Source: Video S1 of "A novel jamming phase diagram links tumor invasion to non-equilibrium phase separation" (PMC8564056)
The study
The authors embed multicellular spheroids of two human breast cell lines, non-tumorigenic epithelial MCF-10A and metastatic MDA-MB-231 (mesenchymal markers), in rat-tail collagen I, and measure cell shape, packing and movement at different collagen concentrations.

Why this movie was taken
It compares the two lines at two collagen concentrations over about 48 h. Four panels: columns are MCF-10A (left) and MDA-MB-231 (right); rows are 2 mg/ml (top) and 4 mg/ml (bottom) collagen. Spheroids were formed for 48 h with 2.5% Matrigel before embedding. Label-free DIC, no fluorescent marker: minimum intensity projections of stitched 3 × 3 tiled, 200 µm z-stacks (10× air objective), so spheroid and cells look dark on a light background. Images were taken every 10 min. Each panel has its own clock (hours:minutes), and these do not match exactly: at the start top left reads 01:20, the others 00:10. Scale bars 500 µm.

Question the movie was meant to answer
How do the spheroid and its cells behave in the surrounding collagen over time, and does this depend on cell line and collagen concentration?

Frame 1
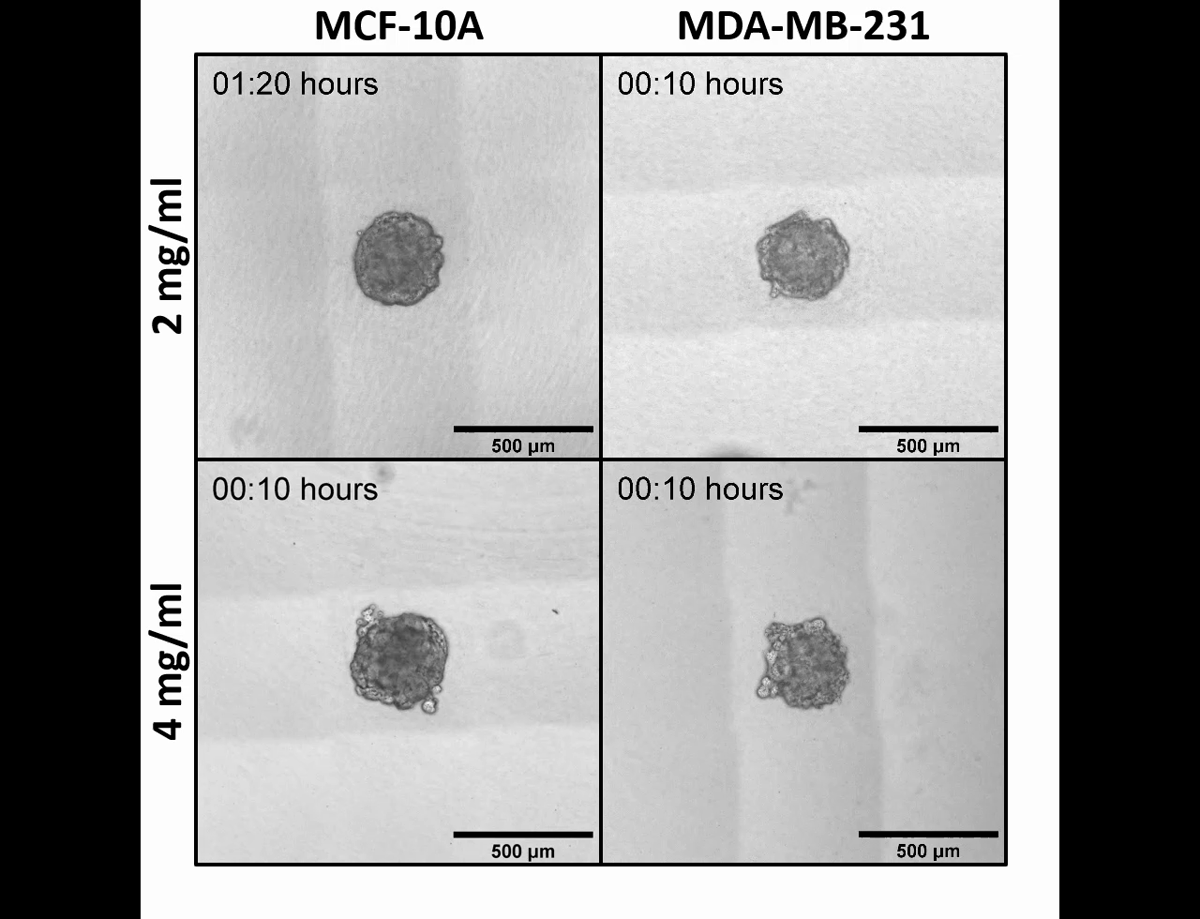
Each panel holds one spheroid, probably of several thousand cells if it is roughly ball-shaped (my estimate from its size), caged in a collagen I network that the cells can grip through integrins, pull on, squeeze through or cut with proteases. From other work, MCF-10A cells are held together by E-cadherin junctions coupled to actin, whereas MDA-MB-231 cells lack E-cadherin and usually invade singly (PMC6875428); they probably owe much of their cohesion here to the Matrigel added during spheroid formation, which integrins can bind. Leaving the spheroid therefore sets cell–cell adhesion and cortical tension against traction on the matrix. More collagen generally makes the gel stiffer and, somewhat irregularly, its pores smaller (PMC4589685), which offers firmer grip but more confinement, so the experiment asks whether cells stay packed, move within the mass or escape, and whether they leave singly or together.

At this point all four spheroids are compact and uninvaded: each is about 320–370 µm across, with a definite border and no cells or clear protrusions extending into the gel. Both lines start alike, so any later difference cannot be put down to a large difference in starting size. Rounded, refractile cells cling to the rim of both 4 mg/ml spheroids; they are probably loosely attached or dying cells left from assembly, not invaders, since they lack an elongated, migrating shape.

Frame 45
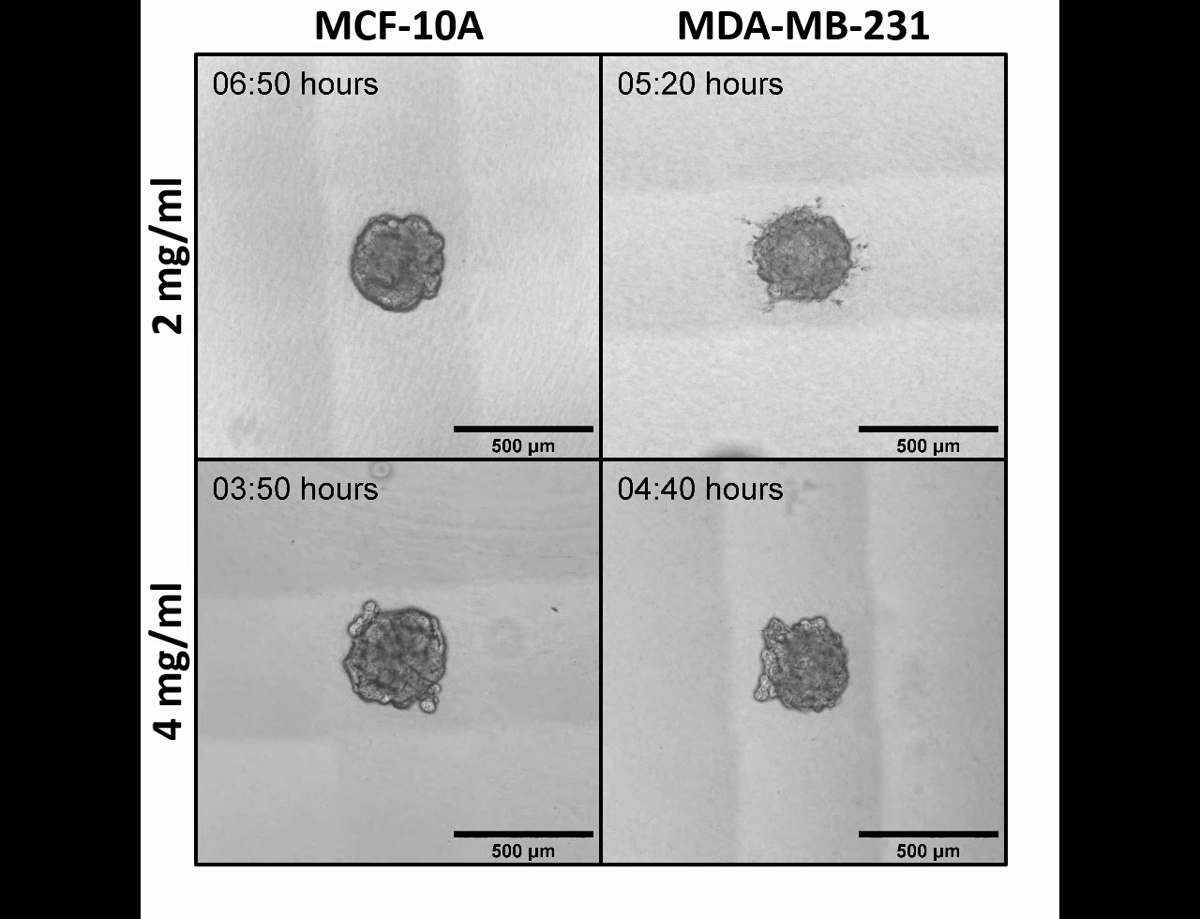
The MDA-MB-231 cells in 2 mg/ml collagen have begun to invade. Short, thin processes appear at the rim by roughly 2–3 h and by 05:20 surround most of the spheroid, most reaching 30–70 µm into the gel and one faint tip about 100 µm. These are probably actin-driven protrusions and the leading ends of elongating cells gripping fibres through integrins. Most cell bodies still seem to be in the mass, so few, if any, have fully left.

In 4 mg/ml the same line keeps a scalloped, spike-free border at 04:40, later than the first spikes in 2 mg/ml, so the clock offset cannot explain the delay. Smaller pores probably slow entry, perhaps until proteases widen a path. This spheroid nevertheless widens by about 15–20 µm, so it swells or spreads as a packed mass before it invades.

Both MCF-10A spheroids stay cohesive and widen by a similar 15–20 µm. The 2 mg/ml one forms rounded lobes with smooth outlines, suggesting that junction-coupled cells shift as groups. A few hours is too short for division to explain much of this, and because it is shared by both lines it is not a sign of epithelial cohesion; relaxation and flattening after embedding are possible causes.

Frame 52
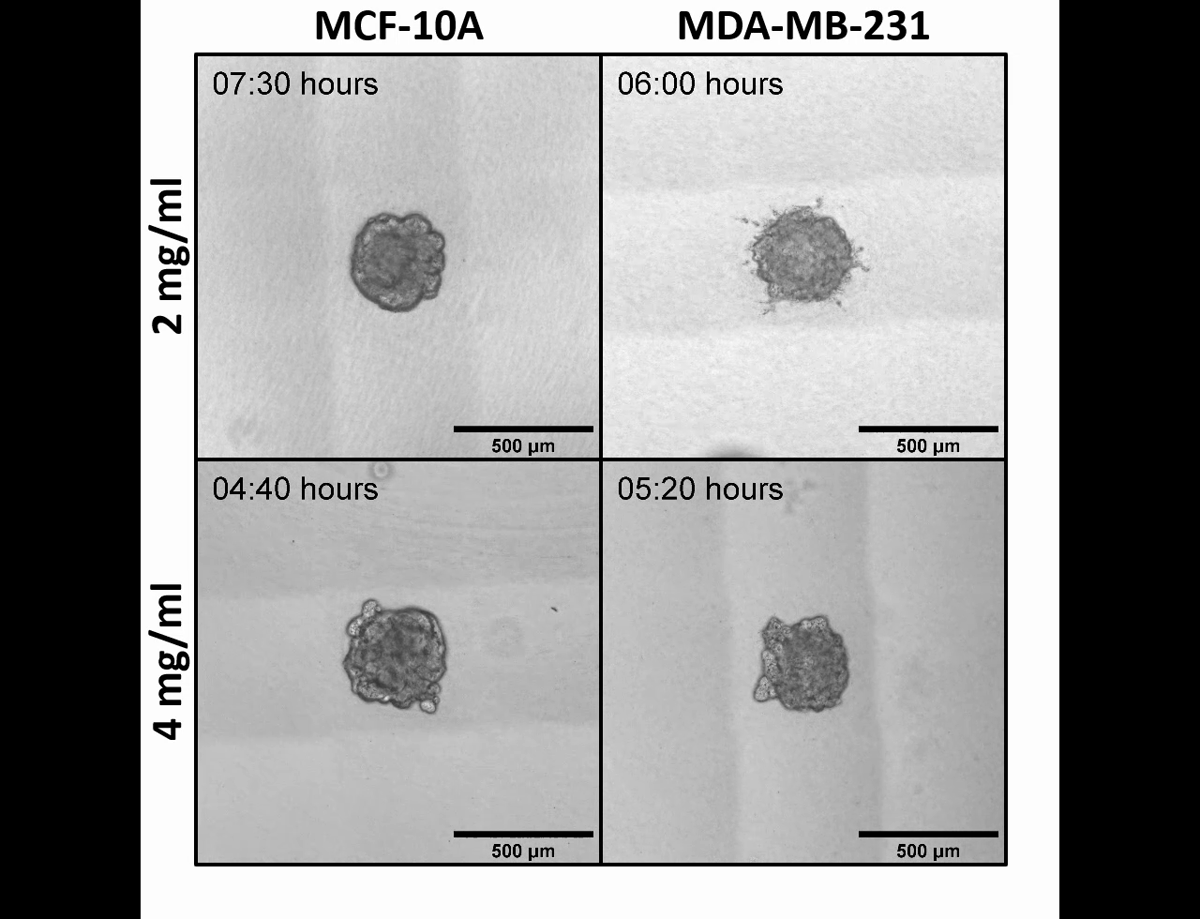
The MDA-MB-231 cells in 2 mg/ml collagen keep probing the gel, but slowly. Over these 40 min a few processes become more distinct and perhaps 10–20 µm longer, while the overall invaded fringe hardly widens and no cell clearly separates from the mass. Slow net advance would fit cells that extend, grip fibres and partly retract before their bodies, and especially the stiff nucleus, are drawn through the pores; neither the nuclei nor the fibres can be resolved here.

The 4 mg/ml MDA-MB-231 spheroid now reaches 05:20, allowing a comparison at equal clock time: it still has a scalloped border without spikes, whereas its 2 mg/ml counterpart was already ringed by them at 05:20. This strengthens the case that denser collagen delays entry, though with one spheroid per condition.

Both MCF-10A spheroids stay cohesive with almost unchanged outlines. The lobes in 2 mg/ml persist, so they are lasting shape changes rather than passing bulges.

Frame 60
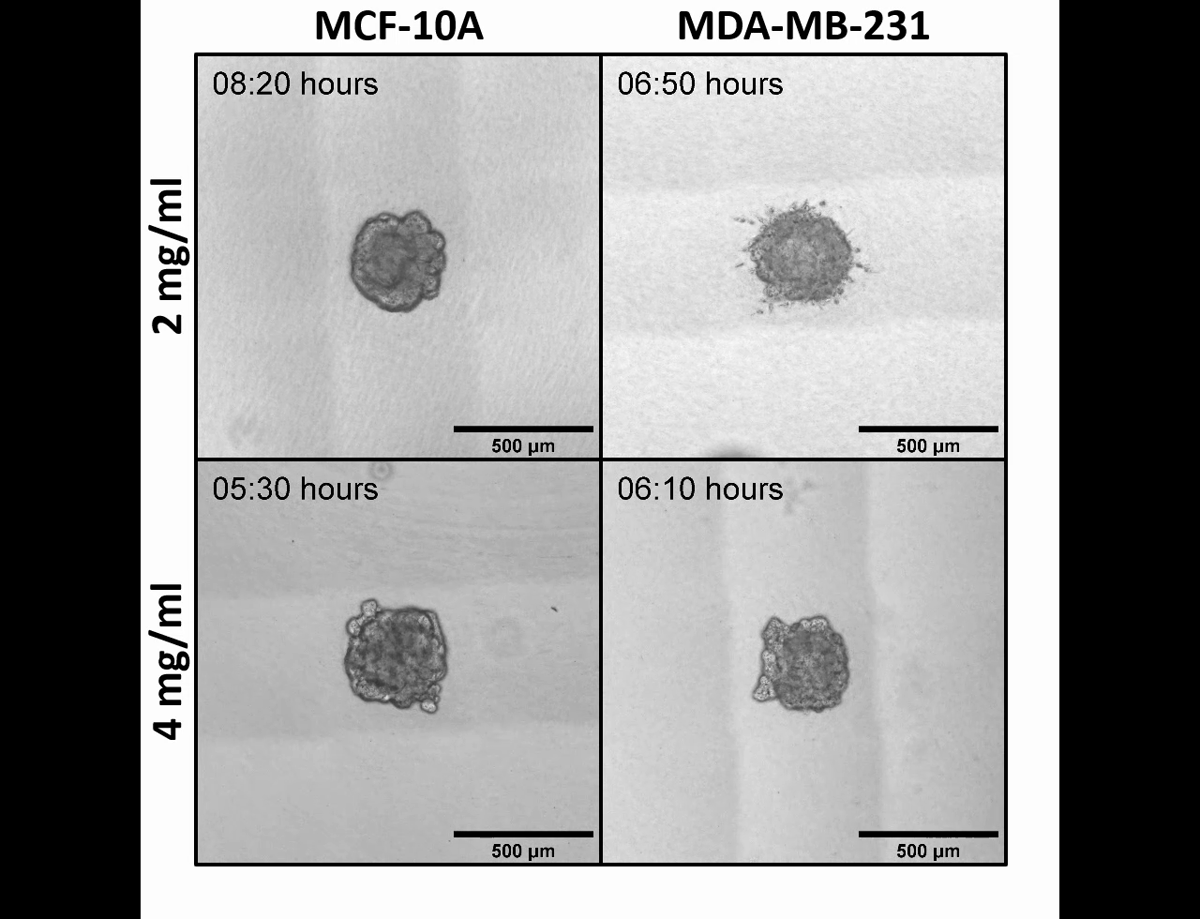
The MDA-MB-231 cells in 2 mg/ml collagen are filling out their fringe, and the first single cells now appear to leave it. Over 50 min more fine, radial processes appear, especially along one arc of the rim, while some of the longer ones seen at 06:00 shorten or lose their link to the mass. Such turnover would suit protrusions that grip fibres, pull and let go, with only some attachments strong enough to draw a cell forward. One cell-sized, radially stretched body moves about 30 µm outward, and by 06:50 clear gel of nearly 60 µm separates it from the border. That is near 40 µm/h and fits a cell pulling itself free. Other small bodies lie closer to the rim and could still be the thick ends of processes whose thin stalks are not resolved.

In 4 mg/ml the same line is still free of spikes at 06:10, at least 3 h after its 2 mg/ml counterpart began, and its rounded rim cells stay put without elongating, which fits their being non-invading cells.

Both MCF-10A spheroids keep smooth, lobed borders with little change, so cohesion still holds at both collagen concentrations.

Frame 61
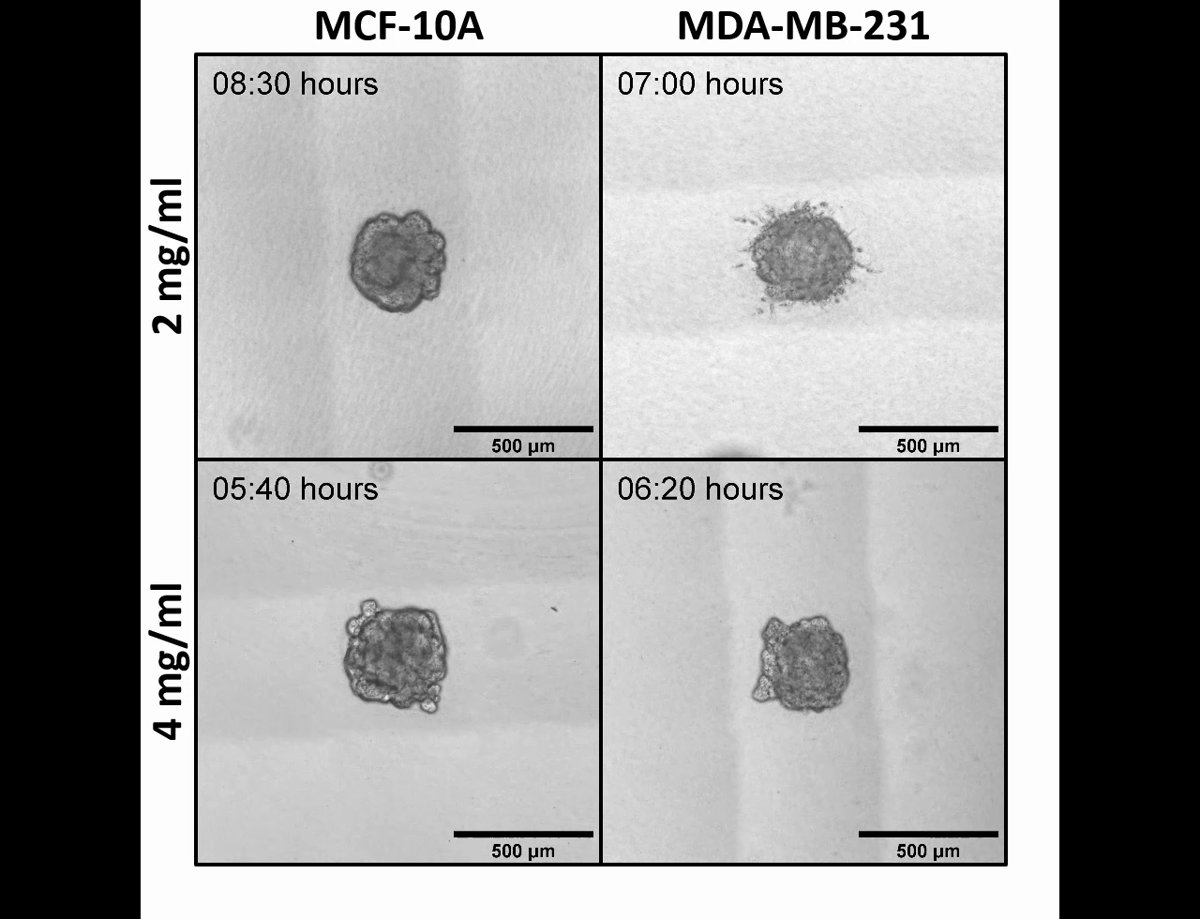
No spheroid takes a clear new step in these 10 min, which is expected: at the typical 3D speeds reported for MDA-MB-231 cells, a cell would advance only a few micrometres. The MDA-MB-231 cells in 2 mg/ml collagen keep nearly the same fringe. One thin process may reach slightly farther into the gel, but a single frame cannot separate growth from a faint tip becoming visible. The stretched cell that has come free holds its place, still about 60 µm from the rim and without a visible link, so it is probably pausing between pulls.

In 4 mg/ml the same line still shows no spikes at 06:20.

The MCF-10A spheroid in 4 mg/ml holds its outline and its attached rounded rim cells, while the mottling inside it shifts a little. Cells could be jostling within a fixed boundary, but a minimum projection through depth also changes with small focus or brightness differences, so this is not yet evidence of internal movement. The 2 mg/ml MCF-10A lobes are unchanged.

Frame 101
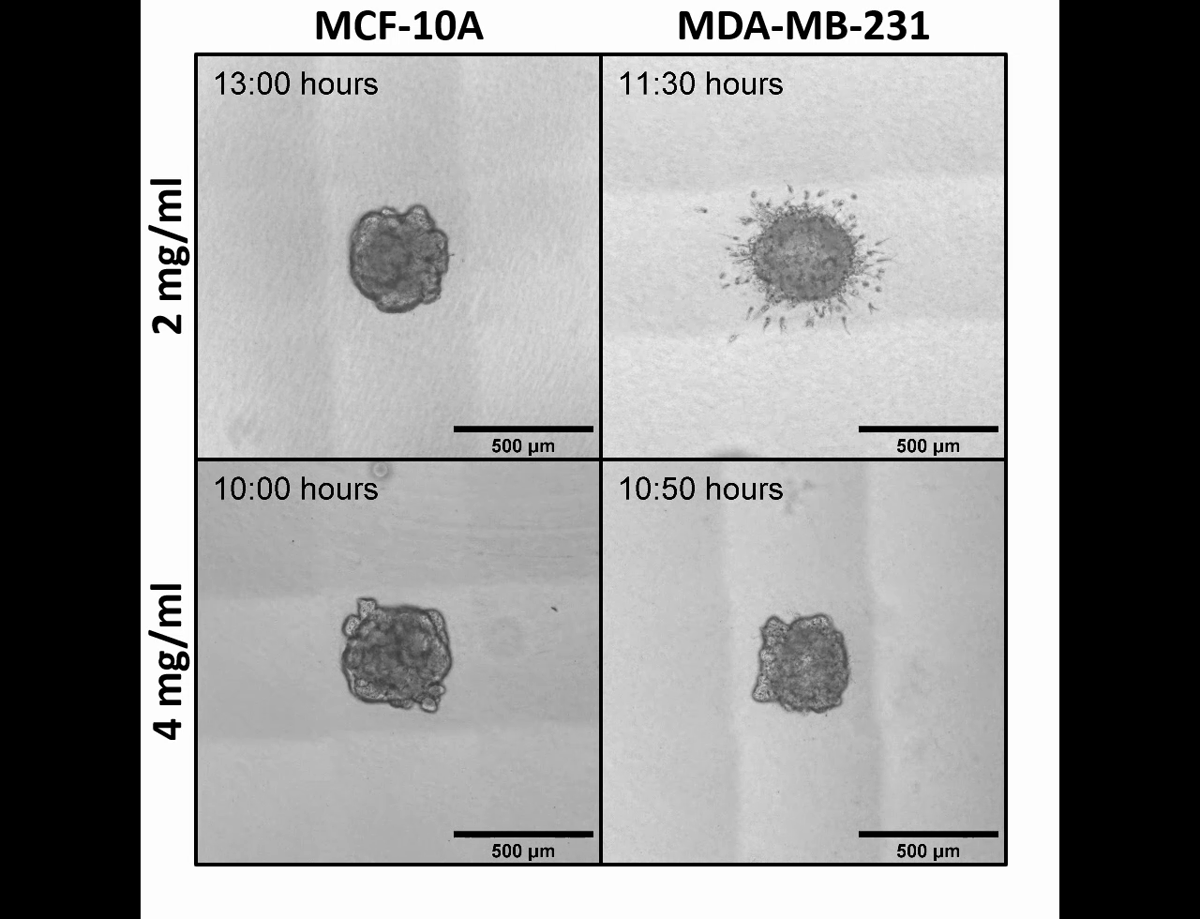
The MDA-MB-231 cells in 2 mg/ml collagen now leave the spheroid in numbers. By 11:30 dozens of small, tapered bodies, many with thin tails, lie apart from the mass and from each other. Most are within about 120 µm of the rim and a few beyond 200 µm. The separation builds up gradually from about 07:00 on, with the front gaining perhaps 10–15 µm/h; the first cell to come free moves from roughly 60 to 110 µm off the rim by 10:00. Their roughly radial paths, without connected strands, indicate single-cell invasion, probably because weak cell–cell adhesion yields to traction on the fibres.

In 4 mg/ml the same line remains packed at 10:50 and widens by about 10 µm, with at most a few very fine hairs at the rim, perhaps its first probing.

Both MCF-10A spheroids widen smoothly by roughly 15–20 µm, which division, spreading or both could explain. In 4 mg/ml the rim cells stay attached and change shape, making the dying-cell reading less likely. The 2 mg/ml spheroid keeps its lobes but shows one short, thin process, so cohesion does not prevent all probing.

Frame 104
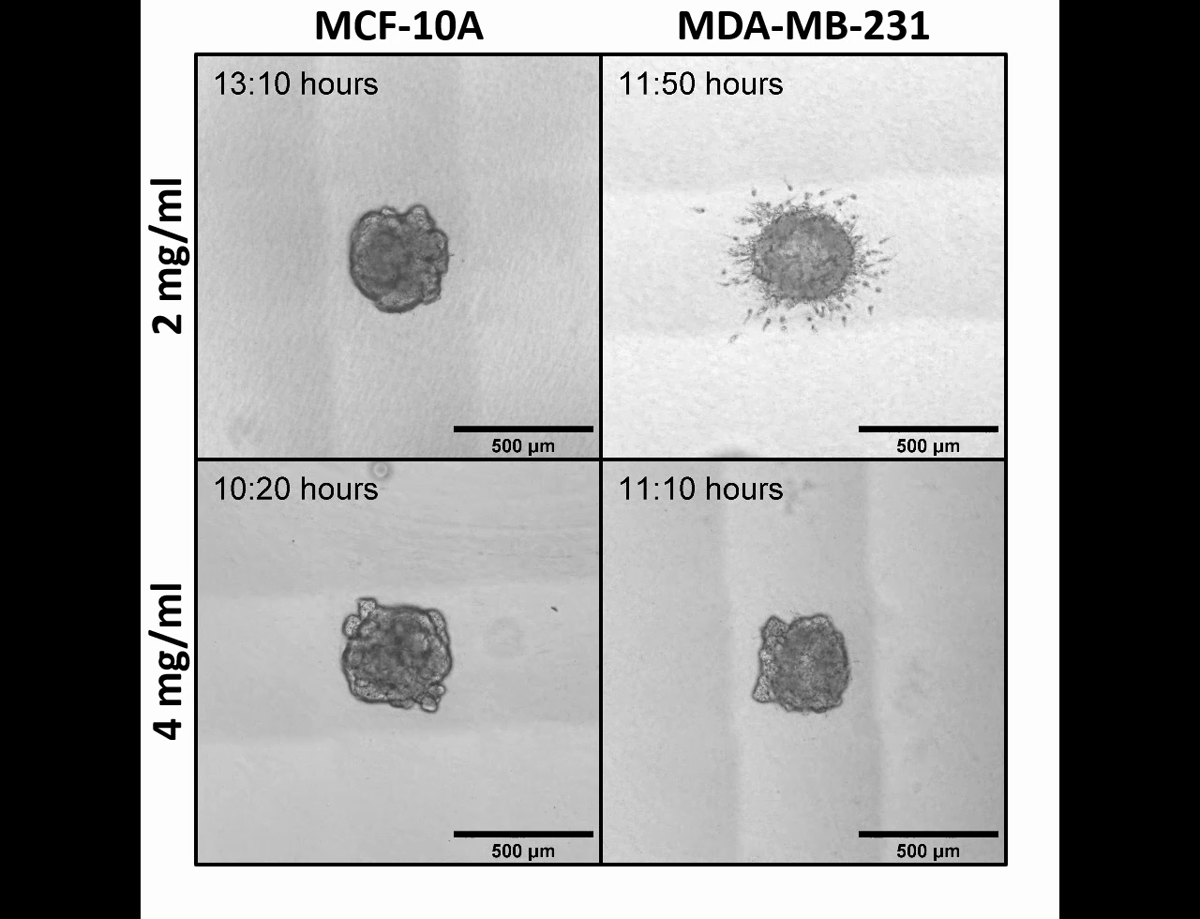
The MDA-MB-231 cells in 2 mg/ml collagen keep migrating as individuals over these 20 min, but the invaded zone barely widens. The most distant cell reaches its fine process perhaps 15 µm farther out, while its body follows by only several micrometres. This fits a cell that extends and grips first, then draws its body through the pores. At least some of the thin processes I called tails point away from the spheroid, so they are more likely leading protrusions than trailing ones. Neighbouring cells change length and shape with little net advance, so progress is probably intermittent and differs from cell to cell.

In 4 mg/ml the same line stays packed at 11:10. Its faint hairs at the rim neither lengthen clearly nor pull out a cell, so confinement still seems to prevail.

Both MCF-10A spheroids hold their outlines. The short process in 2 mg/ml persists without a cell following it, so probing alone has not led to escape.

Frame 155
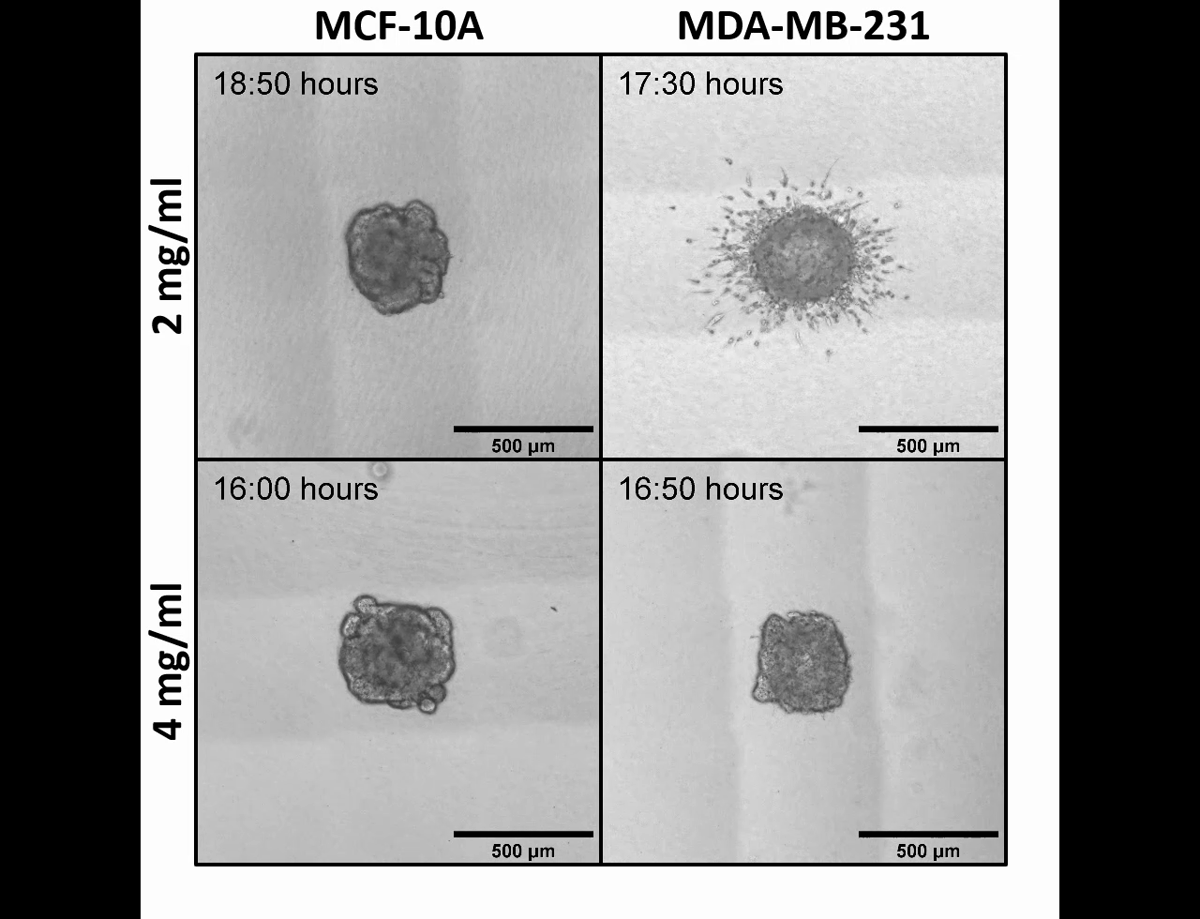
The MDA-MB-231 cells in 2 mg/ml collagen continue to invade as individuals. By 17:30 many more separate, radially stretched cells surround the mass, with most of the zone reaching roughly 150–200 µm from the rim. The outermost body, probably the same leading cell as before, has gained about 95 µm in 5 h 40 min, near 17 µm/h. The core has not visibly shrunk, so escapees may be a small fraction of its cells or be partly replaced by division.

In 4 mg/ml the same line has begun probing: fine processes dot the rim, and one persists for about 3 h, reaching some 80 µm at 16:20 before drawing back to about 40 µm by 16:50. No cell body follows, suggesting that grip is possible but passage is still restricted. Its paler rim cells increasingly blend with the mass, so my reading of them as loose or dying looks too simple.

All three compact spheroids broaden slowly, by perhaps 15–20 µm in MCF-10A and about 10 µm in MDA-MB-231. The 4 mg/ml MCF-10A spheroid rounds its marginal lobes, while the 2 mg/ml one keeps its own. Both MCF-10A spheroids remain cohesive.

